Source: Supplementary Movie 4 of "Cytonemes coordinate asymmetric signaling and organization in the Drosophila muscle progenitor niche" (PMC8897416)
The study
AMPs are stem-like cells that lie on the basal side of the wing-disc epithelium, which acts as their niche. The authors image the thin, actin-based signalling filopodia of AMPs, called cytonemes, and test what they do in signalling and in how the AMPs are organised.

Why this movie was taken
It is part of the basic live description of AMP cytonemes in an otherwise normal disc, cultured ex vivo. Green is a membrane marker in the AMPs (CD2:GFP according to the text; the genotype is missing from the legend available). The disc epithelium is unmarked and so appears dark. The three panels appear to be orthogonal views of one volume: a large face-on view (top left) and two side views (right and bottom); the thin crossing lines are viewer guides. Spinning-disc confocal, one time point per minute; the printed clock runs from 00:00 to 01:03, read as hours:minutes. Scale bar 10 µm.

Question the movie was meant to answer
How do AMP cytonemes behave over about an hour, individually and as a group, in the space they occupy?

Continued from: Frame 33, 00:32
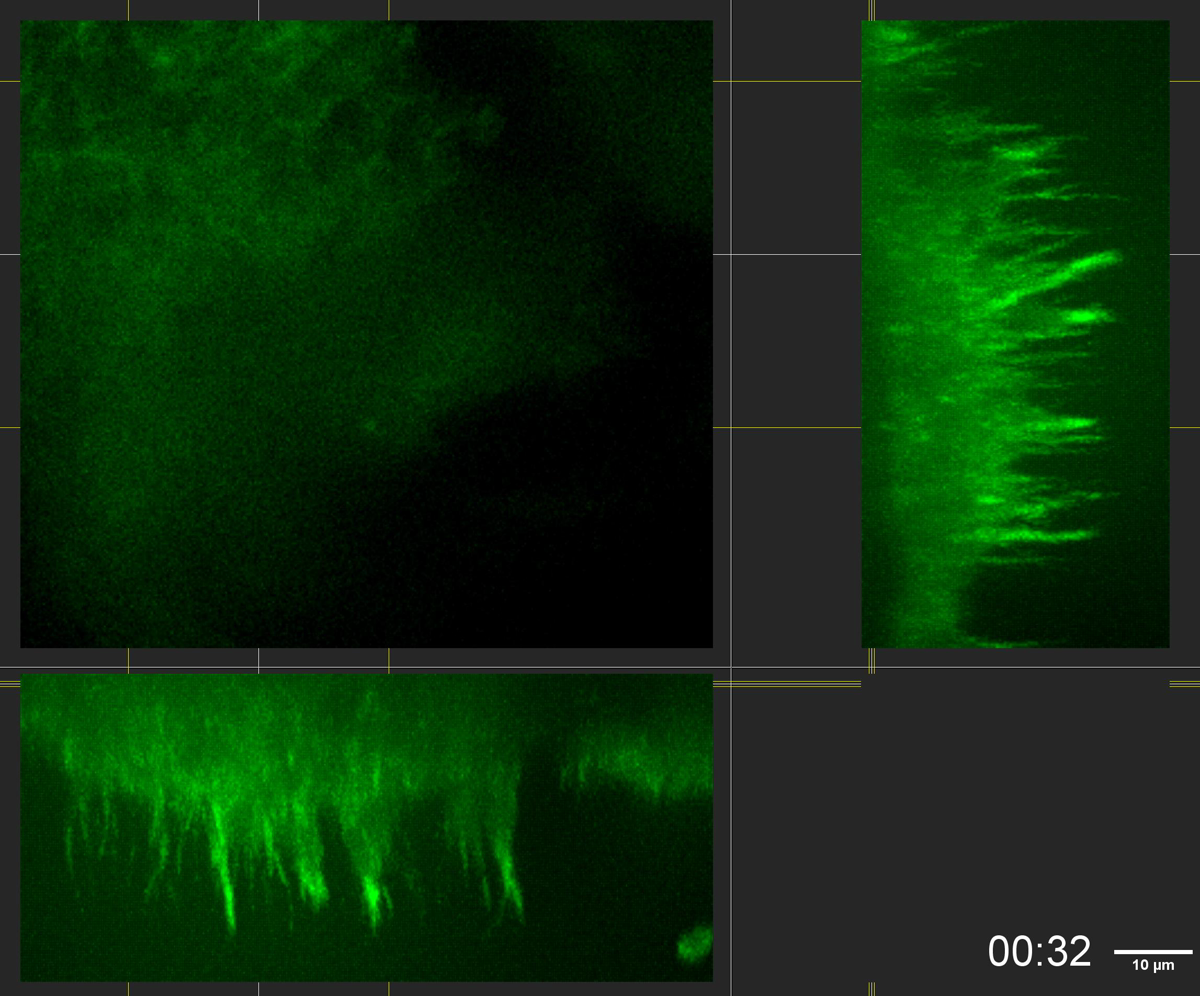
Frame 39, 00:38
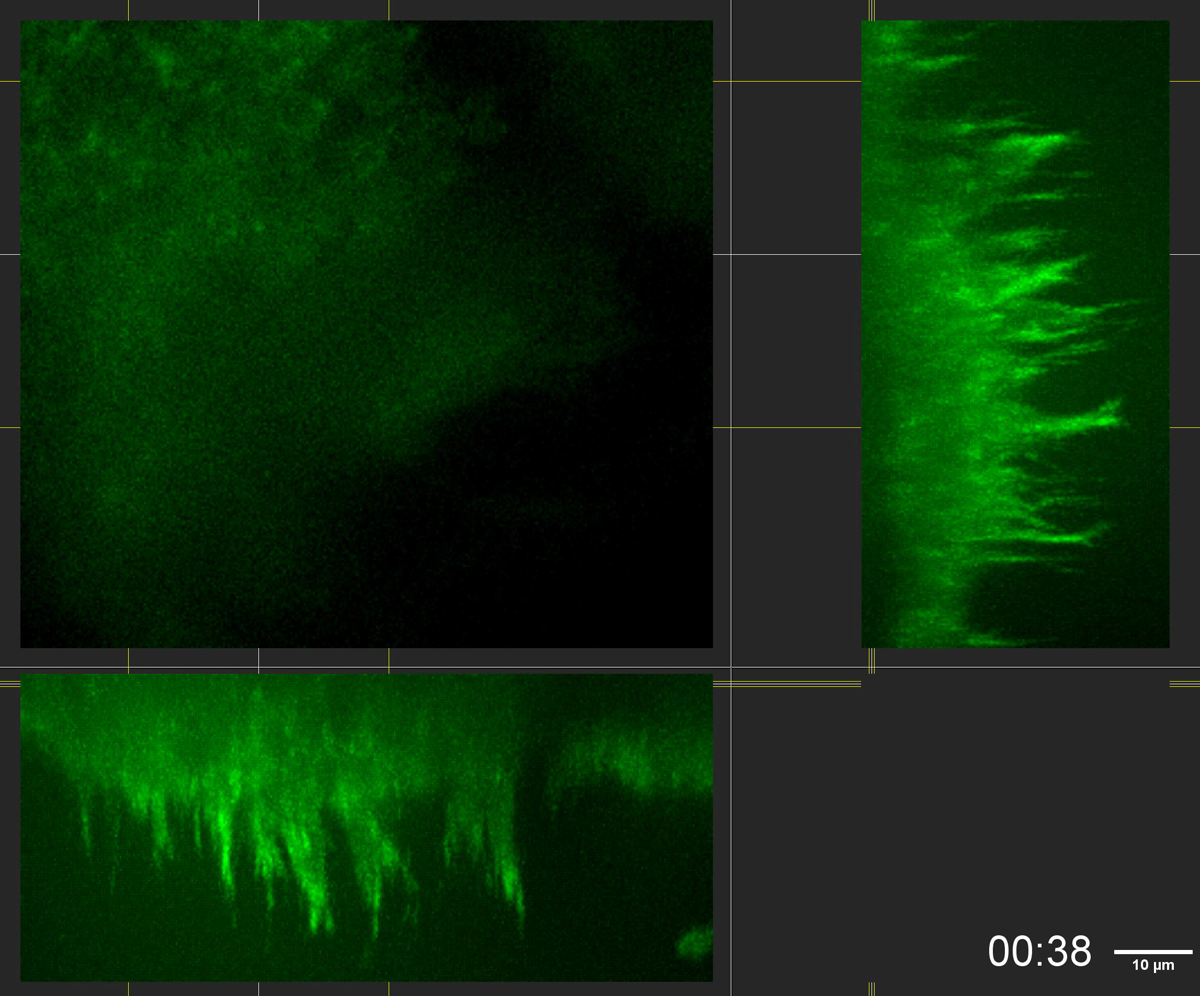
Progenitor cytonemes are exchanging roles: the most prominent projection withdraws while its neighbours build outward. The oblique rod starts to fray almost immediately. By 00:38 it is a broader tuft in the lateral side view, ending roughly 4 µm short of its former reach, with its brightest part nearer the cell layer. The lower side view shows the same loss at the same time, so this is real shortening at a little under 1 µm per minute. Its tip was therefore not durably anchored; membrane may be drawn back as its actin disassembles. The bright-ended tuft beside it opens into fine strands, one reaching about 3 µm farther.

Farther along, two parallel strands draw into a single shaft by 00:37, advance about 3 µm in both views and end in a small fork. Either separate cytonemes joined along their shafts, or one branched at its tip. The outer cluster of the lower side view, visible from one direction only, stays bright but loses its splayed foot, and a thin strand from its end reaches about 2 µm farther at 00:37 before drawing back. Beside the bright-ended tuft, a fine curved cytoneme grows out to a similar depth by 00:35–00:37. Growth and loss thus occur side by side, without layer-wide synchrony.

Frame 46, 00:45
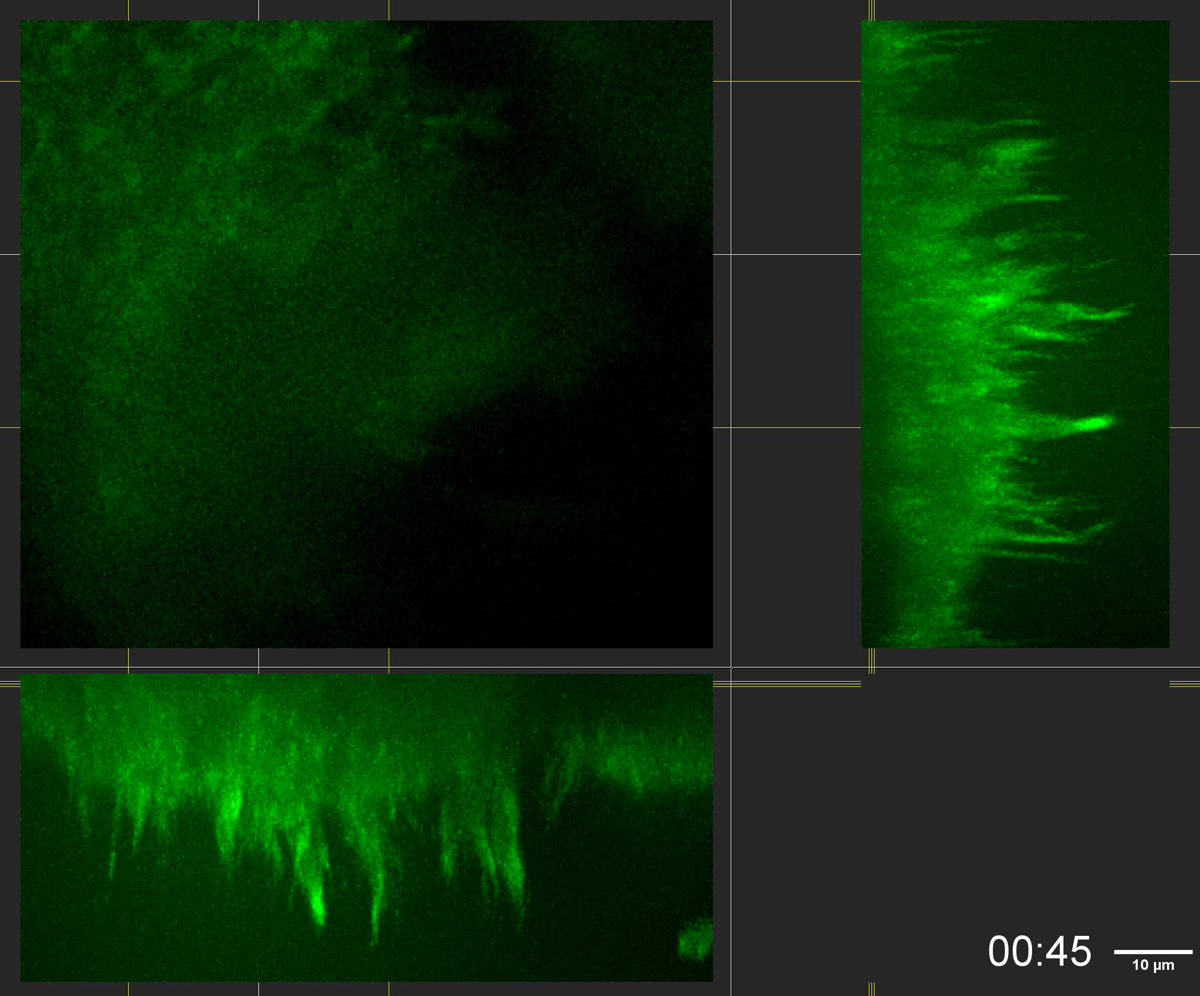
Progenitors are now separating two fates among neighbouring cytonemes: one group collapses toward the cell layer while others compact without losing reach. The former oblique rod stays prominent until about 00:40, then fades and shortens. By 00:45 its membrane is mostly a bright patch near its base, with its outer end about 5 µm back over these seven minutes. Both side views shorten together while brightness gathers at the base, which points to true retraction, probably actin disassembly with membrane drawn inward, and not to a change of angle.

The fine strands beside it instead gather into one bright projection by 00:42 that keeps nearly the same reach. Farther along, the small fork closes within minutes, and by 00:45 its membrane is concentrated in a bright, blunt end whose reach changes by only about 1 µm. Both groups narrow at constant depth in the lower side view too, so their compaction is real in three dimensions. Tip adhesion or convergence could explain it; contact is not resolved.

The outer cluster of the lower view follows its own course: a bright, blunt end builds by 00:39–00:40, then splays and loses most of its brightness by 00:45 while its reach changes little. Compaction recurs in several groups, but retraction remains local.

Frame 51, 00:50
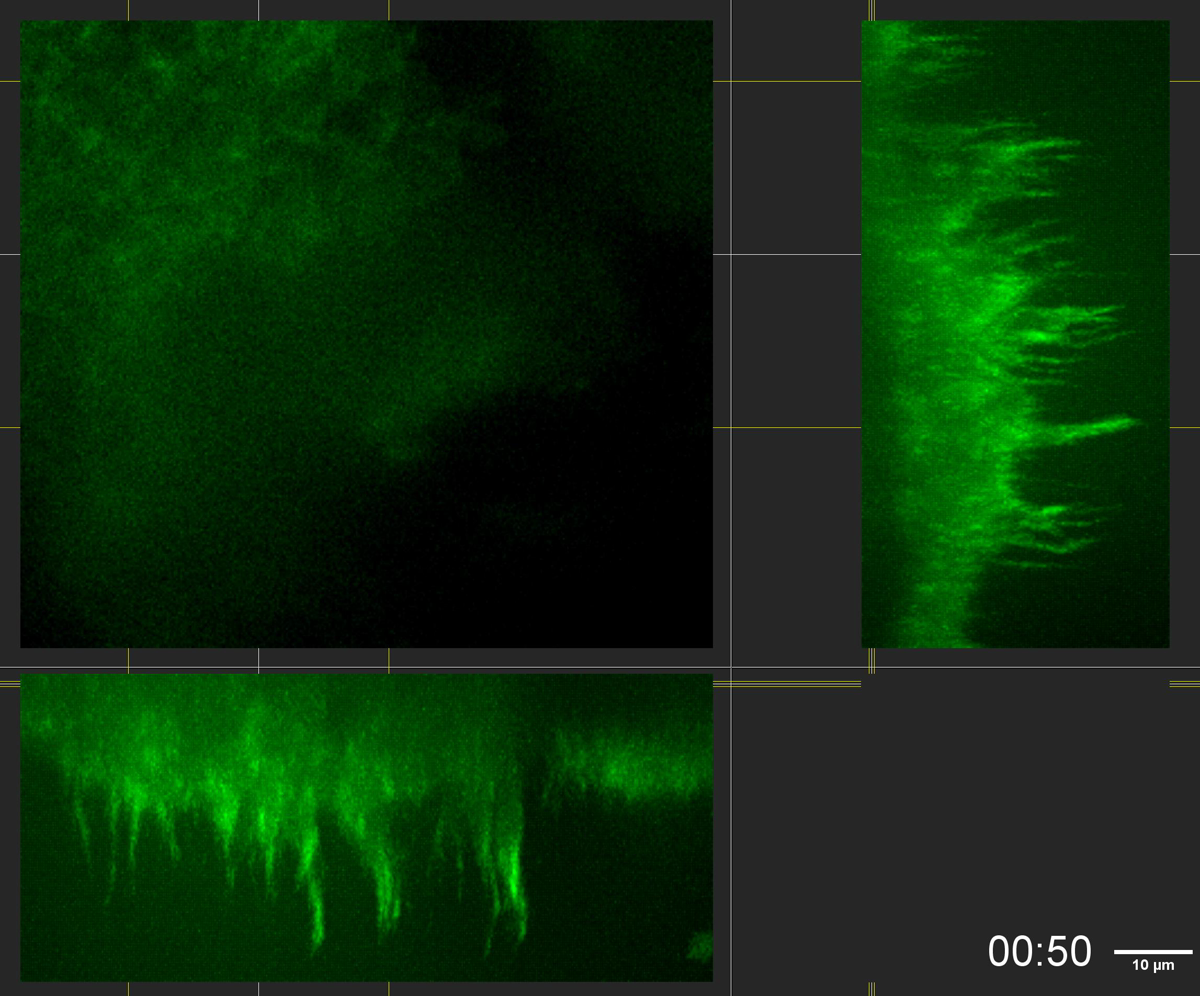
Progenitors are now redistributing membrane along cytonemes and reopening some of the groups that had compacted. The projection with the bright, blunt end keeps that end until about 00:47. Its membrane then spreads back along the shaft, and by 00:50 it is an evenly bright, slender rod in the lateral side view and an equally long, thin strand in the lower one. Its outer end sits nearly 3 µm farther out in both views, while the cell-layer edge beside it shifts by about 1 µm at most, so most of this is growth. The end accumulation was therefore transient; converged tips may have separated, or membrane gathered there may have been used to lengthen the cytoneme.

The neighbouring bright projection broadens, then splays into several strands by 00:50 and ends 1–2 µm shorter, again in both views. The collapsed group beside it leaves bright membrane near the cells and does not regrow. The outer cluster of the lower view rebuilds instead: from 00:46 it brightens two- to threefold and reaches about 3 µm farther. Reversible bundling continues, still locally timed.

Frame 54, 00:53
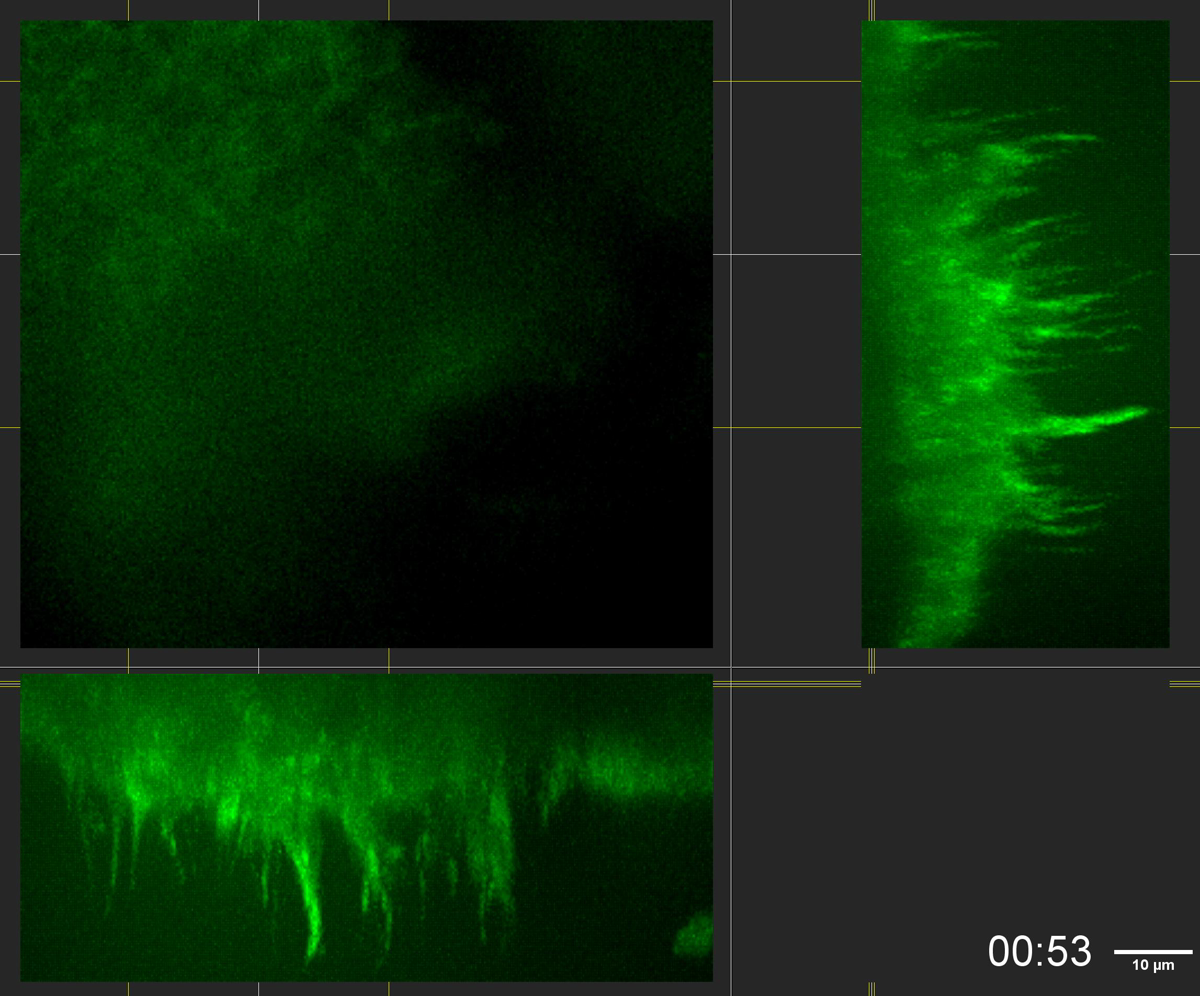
Progenitors now keep a few stout projections while the groups around them come apart, so neighbouring cytonemes again differ in stability. The slender rod persists and its tip gains only about 1 µm. The lower side view shows the same rod filling out into a continuous, bright, tapered projection that slants down from one side of its cluster, so membrane or neighbouring cytonemes have probably joined its shaft. The splayed group beside it separates further into fine, nearly parallel strands, the faintest reaching 2–3 µm beyond the former ends in both views. Loss of bundling here is therefore not retraction: weaker adhesion between strands could release them while their actin cores persist.

The outer cluster of the lower side view loses its bright outer shaft after 00:51 and becomes a broader tuft, with most of its membrane ending roughly 3 µm short. Its brightness falls along the outer part as the tuft broadens, which fits partial withdrawal after a build-up of only a few minutes. Toward one end of the lateral view, a curved cytoneme meanwhile lengthens by about 3 µm.

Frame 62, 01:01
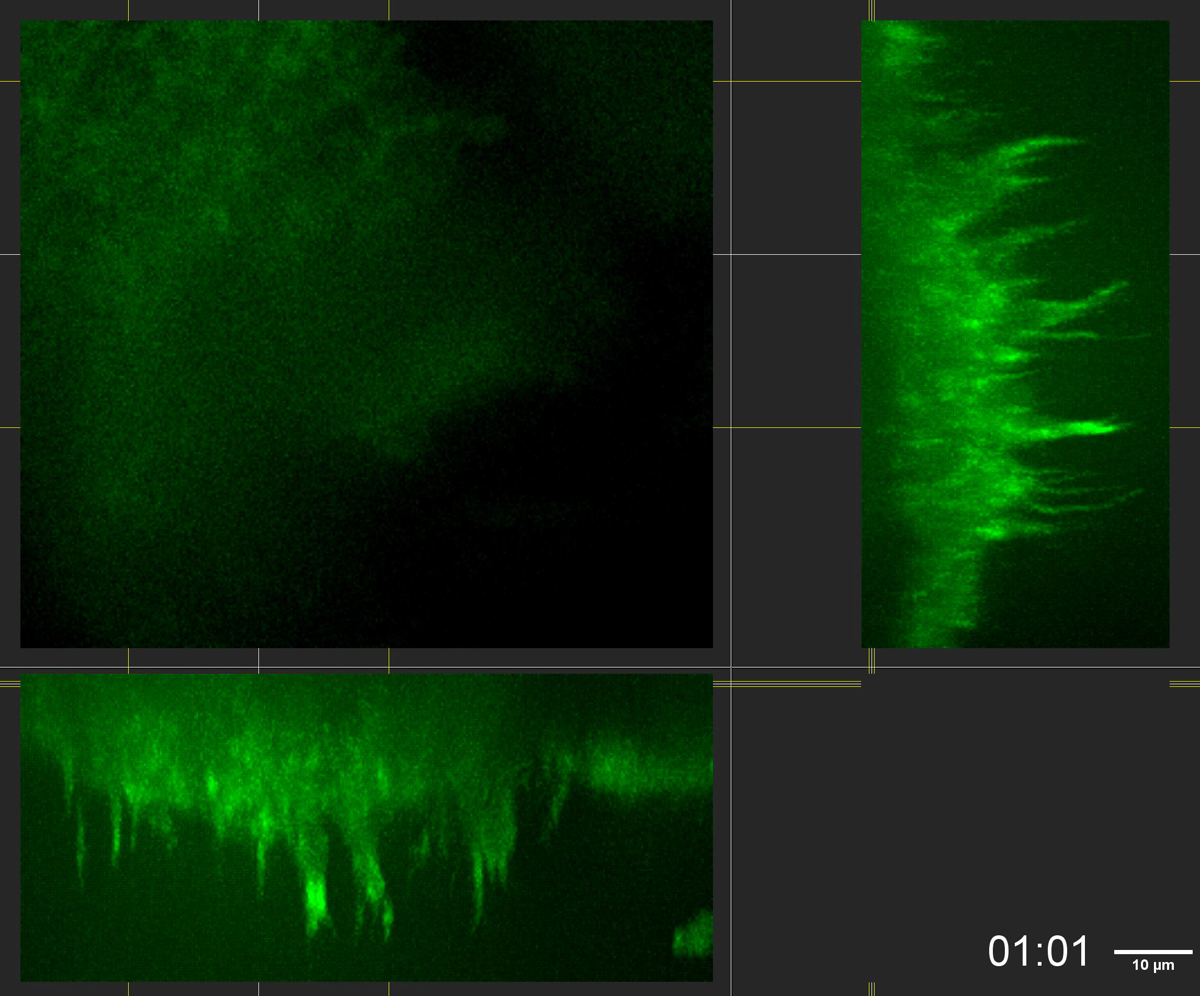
Progenitors are again drawing loose cytonemes together and concentrating membrane along the outer parts of established ones. In the lateral side view, the strands released by 00:53 gather into a forked tuft by about 00:57. By 01:01 most of this group is one slender, curved projection beside a straight, faint-tipped strand. Adhesion between shafts could rejoin them, so their earlier separation was reversible.

The neighbouring rod persists but remodels its end. In the lower side view its tip opens at 00:54–00:57 into a clear fork with prongs of unequal depth, and by 01:01 the fork has closed into a blunt, bright end on a dimmer shaft. Over the same time the rod shortens 2–3 µm in both views and swings, in the lateral view, from oblique to nearly perpendicular to the layer, so a lasting projection is not a rigid or fixed one. The fork suggests that it holds several cytonemes or branches whose ends part and reconverge; contact with the epithelium remains unresolved.

Near the layer's ends, one fine cytoneme reaches about 4 µm farther, while the curved one at the other end lengthens to 00:57 and then loses about 4 µm. After an hour, the fringe persists through local turnover, without layer-wide synchrony.

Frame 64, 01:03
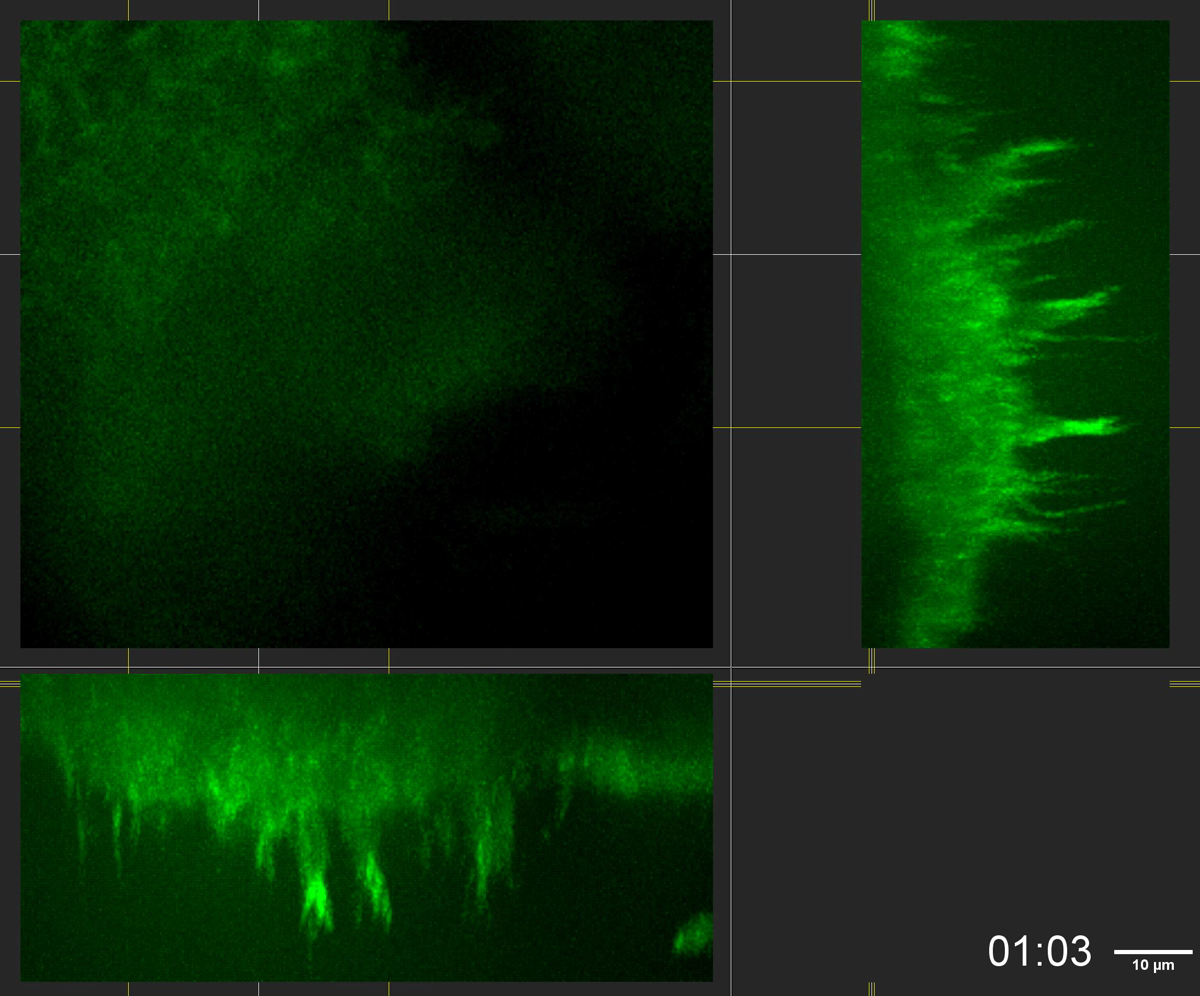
Progenitors end the hour still regrouping cytonemes, with little change in reach. In the lateral side view, the slender curved projection draws its loose strands into a thicker, brighter shaft and ends within about 1 µm of its earlier tip. The neighbouring rod broadens and frays slightly at its end without shortening. In the lower side view the same rod's blunt, bright end opens into two prongs at the same depth. Together with the earlier fork, this favours converged cytonemes or branches over a single swollen tip. The fine cytoneme that had lengthened near the layer's end loses about 2 µm.

Over the hour, single cytonemes lengthen or withdraw within minutes, and small groups bundle and separate reversibly. The fringe nevertheless keeps facing the presumed epithelium. Such turnover could let progenitors keep sampling the niche, and share spots within it, while retaining some attachments, but the membrane marker reports neither adhesion nor FGF signalling.

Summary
Adult muscle progenitors keep a polarised fringe of cytonemes facing the presumed epithelium, their niche, whose FGFs control progenitor number and location (PMC8021398). Here the fringe lasts the whole hour, mostly 10–15 µm deep, while its members are remodelled at net rates of about 0.5–2.5 µm per minute, probably by local actin assembly and disassembly. One cytoneme lengthens about 8 µm between 00:10 and 00:15; another, from a separate progenitor patch, completes its visible life between about 00:18 and 00:25. The two side views show several structures from two directions, which confirms their changes. A shaft present by about 00:11 brightens by 00:26, straightens into a rod by 00:32 and has collapsed to its base by 00:45. A neighbour forms from 00:32, is blunt-ended at 00:45, grows about 4 µm by 00:53, then shortens, and persists to 01:03. Groups bundle and separate repeatedly, and bright ends at 00:30, 00:38 and 00:55–01:03 split into prongs or feet, so they were probably converged tips. Weak adhesion between shafts or shared gaps in the epithelium could explain this.

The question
Individually, cytonemes extend, withdraw, bend and persist on different schedules, from about five minutes to more than thirty for bundled shafts. As a group, they occupy the same zone on one face of the progenitor layer, and several can converge on one spot and part again (00:09–00:11, 00:28–00:32, 00:50–01:03). This fits the authors' description of dynamic niche sharing. Length changes in separate parts of the fringe are essentially uncorrelated, so there is no layer-wide synchrony. The movie answers the question partly. Turnover and local grouping are clear, but the side views project 30–45 µm of tissue, so crowded strands cannot be assigned to single cells, and convergence seen from one side may be overlap. The face-on view is a thin slice through the progenitor layer, away from the cytonemes. With the epithelium unmarked, neither its boundaries nor contacts are visible, and signalling is not reported.

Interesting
First, the deepest tenth of tips stays within a band about 3–4 µm wide in each side view, despite turnover and although the layer's edge recedes by 2–3 µm; single tips occasionally go farther. This could mark a target layer, a barrier or a length limit; moderately sure, since dim tips may be missed and drift contributes. Label epithelial membranes and junctions, and measure tip depth.

Second, a few bundles outlast their members: one from about 00:11 until it collapses by 00:45, and two others from about 00:30 to the end, all three seen in both side views. Stable source cells or gaps in the epithelium could favour these sites; fairly sure of the persistence, not of the cause. Map cytonemes of sparsely labelled cells against epithelial outlines, then perturb adhesion or FGF locally.

Third, a separate progenitor patch narrows its gap to the main mass from about 8 µm to a few micrometres by 00:50–00:57, with fine processes at its edge. Progenitors may be drawing together, but confidence is low: the patch also moves about 5 µm along the depth axis, and a nearby bright object moves about 4 µm the same way, which suggests drift. Track nuclei in the full volume, with an epithelial reference.

